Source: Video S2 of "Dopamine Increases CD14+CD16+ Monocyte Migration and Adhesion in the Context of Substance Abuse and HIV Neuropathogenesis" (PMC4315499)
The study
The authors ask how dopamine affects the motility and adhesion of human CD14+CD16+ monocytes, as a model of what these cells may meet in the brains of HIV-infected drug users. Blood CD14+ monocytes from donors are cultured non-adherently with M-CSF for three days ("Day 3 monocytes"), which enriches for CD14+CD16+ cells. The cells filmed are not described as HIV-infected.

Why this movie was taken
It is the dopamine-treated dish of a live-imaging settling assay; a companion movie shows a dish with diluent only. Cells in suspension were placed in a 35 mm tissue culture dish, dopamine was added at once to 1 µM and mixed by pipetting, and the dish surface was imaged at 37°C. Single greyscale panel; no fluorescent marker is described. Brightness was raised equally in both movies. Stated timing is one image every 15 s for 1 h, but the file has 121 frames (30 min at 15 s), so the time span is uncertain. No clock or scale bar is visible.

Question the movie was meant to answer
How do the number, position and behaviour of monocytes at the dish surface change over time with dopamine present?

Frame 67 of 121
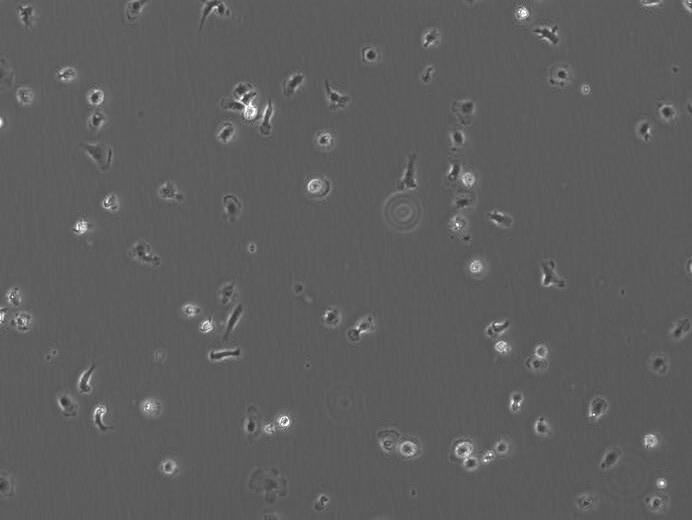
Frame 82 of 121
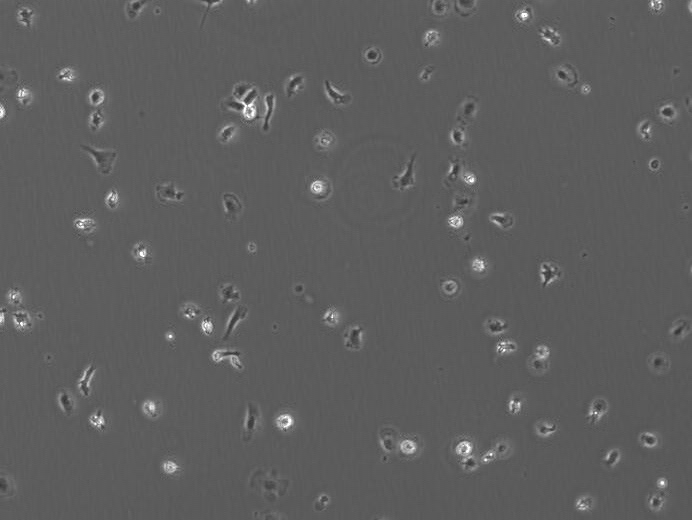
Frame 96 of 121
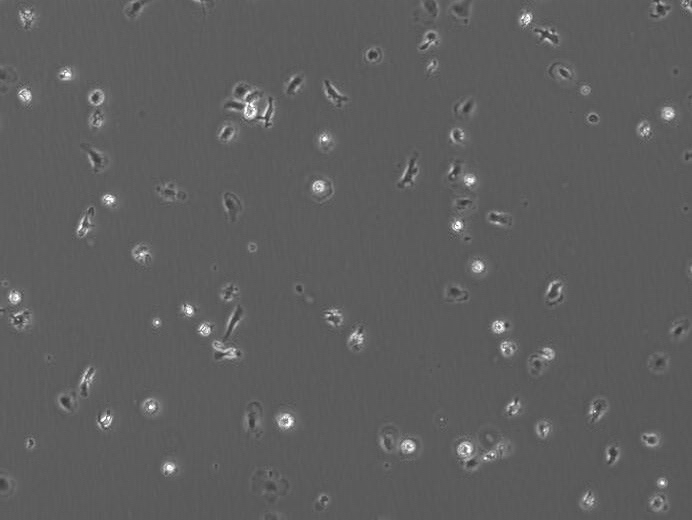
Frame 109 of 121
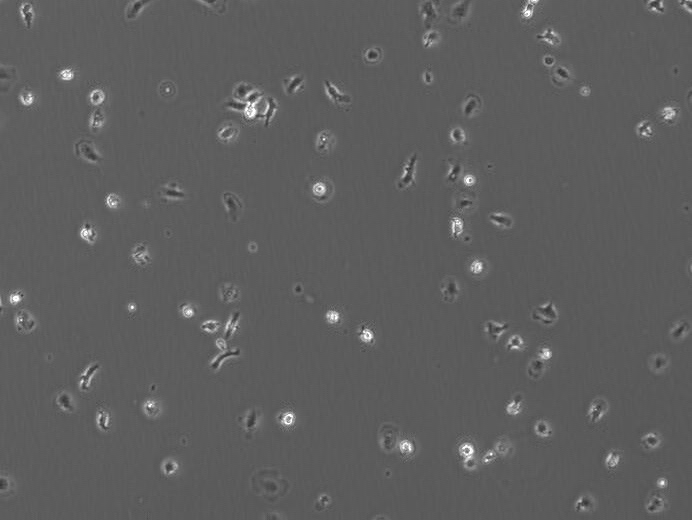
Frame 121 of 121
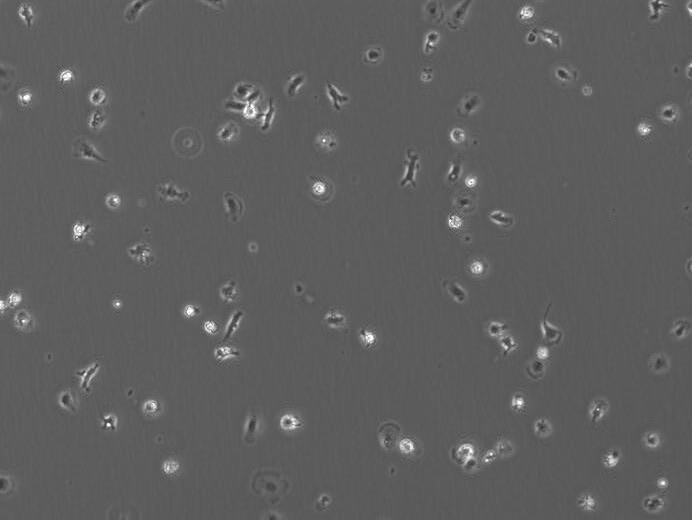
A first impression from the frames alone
A thin, long-lasting bridge links two monocytes. Seen: a fine dark line, hinted at near frame 55 and clear from about frame 76, crosses the gap between the rounded central cell and the spindle cell. It looks like a crossbar at frames 96-110 and persists while the spindle changes shape. The notes do not mention it. Known: monocytes and macrophages can form thin membrane tethers and tunnelling nanotubes. Inference: this could be a tether, a nanotube, or a side filopodium that only touches its neighbour; the image cannot show continuity.

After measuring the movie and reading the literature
A thin strand spans two monocytes after contact
After a spreading immune cell brushed a round neighbour, a fine dark strand spanned the narrow gap between them until the film ended, but this single case cannot show whether it is a true bridge or just a clinging protrusion.

What cannot be tested comes first: the film has no membrane or actin label, no depth and no transfer test, so a true bridge cannot be told from a clinging protrusion. There is one clear event.

The line is real. A round bright monocyte and a spindle-shaped neighbour are joined across 8-9 pixels by a fine dark line. A test demanding a dark ridge in every column passes in 44 of the 46 frames 76-121. Higher in the same gap, between the same two haloes, it passes in at most 9% of frames in any block, and never in empty dish. The test also finds a thin line that is plainly visible in the control dish. A halo edge is therefore a poor explanation.

Its history starts earlier than first reported. At frames 30-33 the spindle's spread front meets the round cell, then withdraws and leaves a dark knob on its edge. The strand shows as the gap clears, steadily from frame 76. It dips, loops briefly at frame 91, then climbs 2-4 pixels while debris hardly moves, so it is probably not glued to the plastic along its length. Matching Figure 6A by eye implies about 30 s per frame, hence about 22 min of clear line (inferred).

Some measurements speak against a bridge. Darkness is never unbroken along the line, and its small steps follow neither cell. The same spindle puts out similar short side branches into empty space. In the dopamine-free dish one spindle's protrusion thins into an equally long-lived line that ends on bare plastic. So such a line needs neither dopamine nor a partner. Among 34 other close pairings in this movie none has a clear strand, and one faint candidate fails the test; in the control, 0 of 10 do.

I favour a side process or retraction strand clinging to the neighbour's edge (about 60%), with a contact-made tether or nanotube at about 20% and a dish-anchored fibre at about 12%. Ownership, adhesion and cause are untested.

The text read does not mention strands, and Figure 6A is too small and stops too early to show this one; Figures 7-9 and S1 Fig do not show it. The nearest paper opened shows labelled nanotubes between human monocytes after LPS (PMC7933571); macrophage work describes both protrusion and contact-then-parting routes, with criteria this line does not demonstrably meet (PMC5561213). What is left as new is one unlabelled instance in a new setting. Interest is low. Membrane and actin dyes with z-stacks, or two-dye transfer, would decide it.

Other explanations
1) Membrane tether or tunnelling nanotube made by contact then parting, about 20%. For: contact then gap with a spanning line; it shifts relative to debris. Against or missing: no label, z or transfer; gap only 8-9 px; full continuity not shown; its steps follow neither cell.
2) Retraction fibre stuck to the dish beside, not on, the round cell, about 12%. For: the control line behaves so, fixed at rows 385-386, with a visible gap from its cell near 114-115; lack of correlation with either cell. Against: the main line dips, tilts and climbs 2-4 px while debris is nearly still; a fibre anchored only at its tip could still pivot.
3) Protrusion of the round cell, about 5%: the knob sits on its edge; ownership untested.
4) Halo overlap or compression, about 3%. Against: the same gap a few rows higher passes in at most 9% of frames, and the other close pairings show no clear line.

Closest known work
Nearest: PMC7933571 (passages opened), live phase contrast of primary human monocytes on plastic, thin intercellular nanotubes peaking 3-6 h after LPS. Same: primary human monocytes, thin strands in phase contrast. Differs: LPS, hourly images, abundant webs, confirmed by membrane and actin labels and SEM.
PMC5561213 (passages opened), mouse macrophages: describes protrusion and contact-then-dislodgement routes; requires at least 8 µm length, above the substrate, joining two cells. Same: candidate routes. Differs: labelled and transfer shown; our line demonstrably meets none of the criteria.
PMC9786993 (search abstract only): migrating cells leave thin retraction fibres, as the control line appears to be. PMC3656870 (search abstract only): THP-1 tethers on VCAM-1, not cell-cell.
Left as new: only one unlabelled instance, with its contact history, in M-CSF-cultured monocytes soon after settling with dopamine.

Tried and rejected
First crop missed the cluster. Whole-frame drift estimates disagreed and several debris tracks jumped objects, so only particles at (252,247) and (661,482) were used. Bottleneck trace was confounded by haloes and does not prove continuity. Right-end row fits at frames 76 and 82 caught the wrong minimum. My earlier statement that the line moves with the spindle was tested and not supported, so it is withdrawn. A second candidate strand near (573,83) failed the ridge test. Dopamine effect: 1 clear strand against 0 in one dish each, not testable.

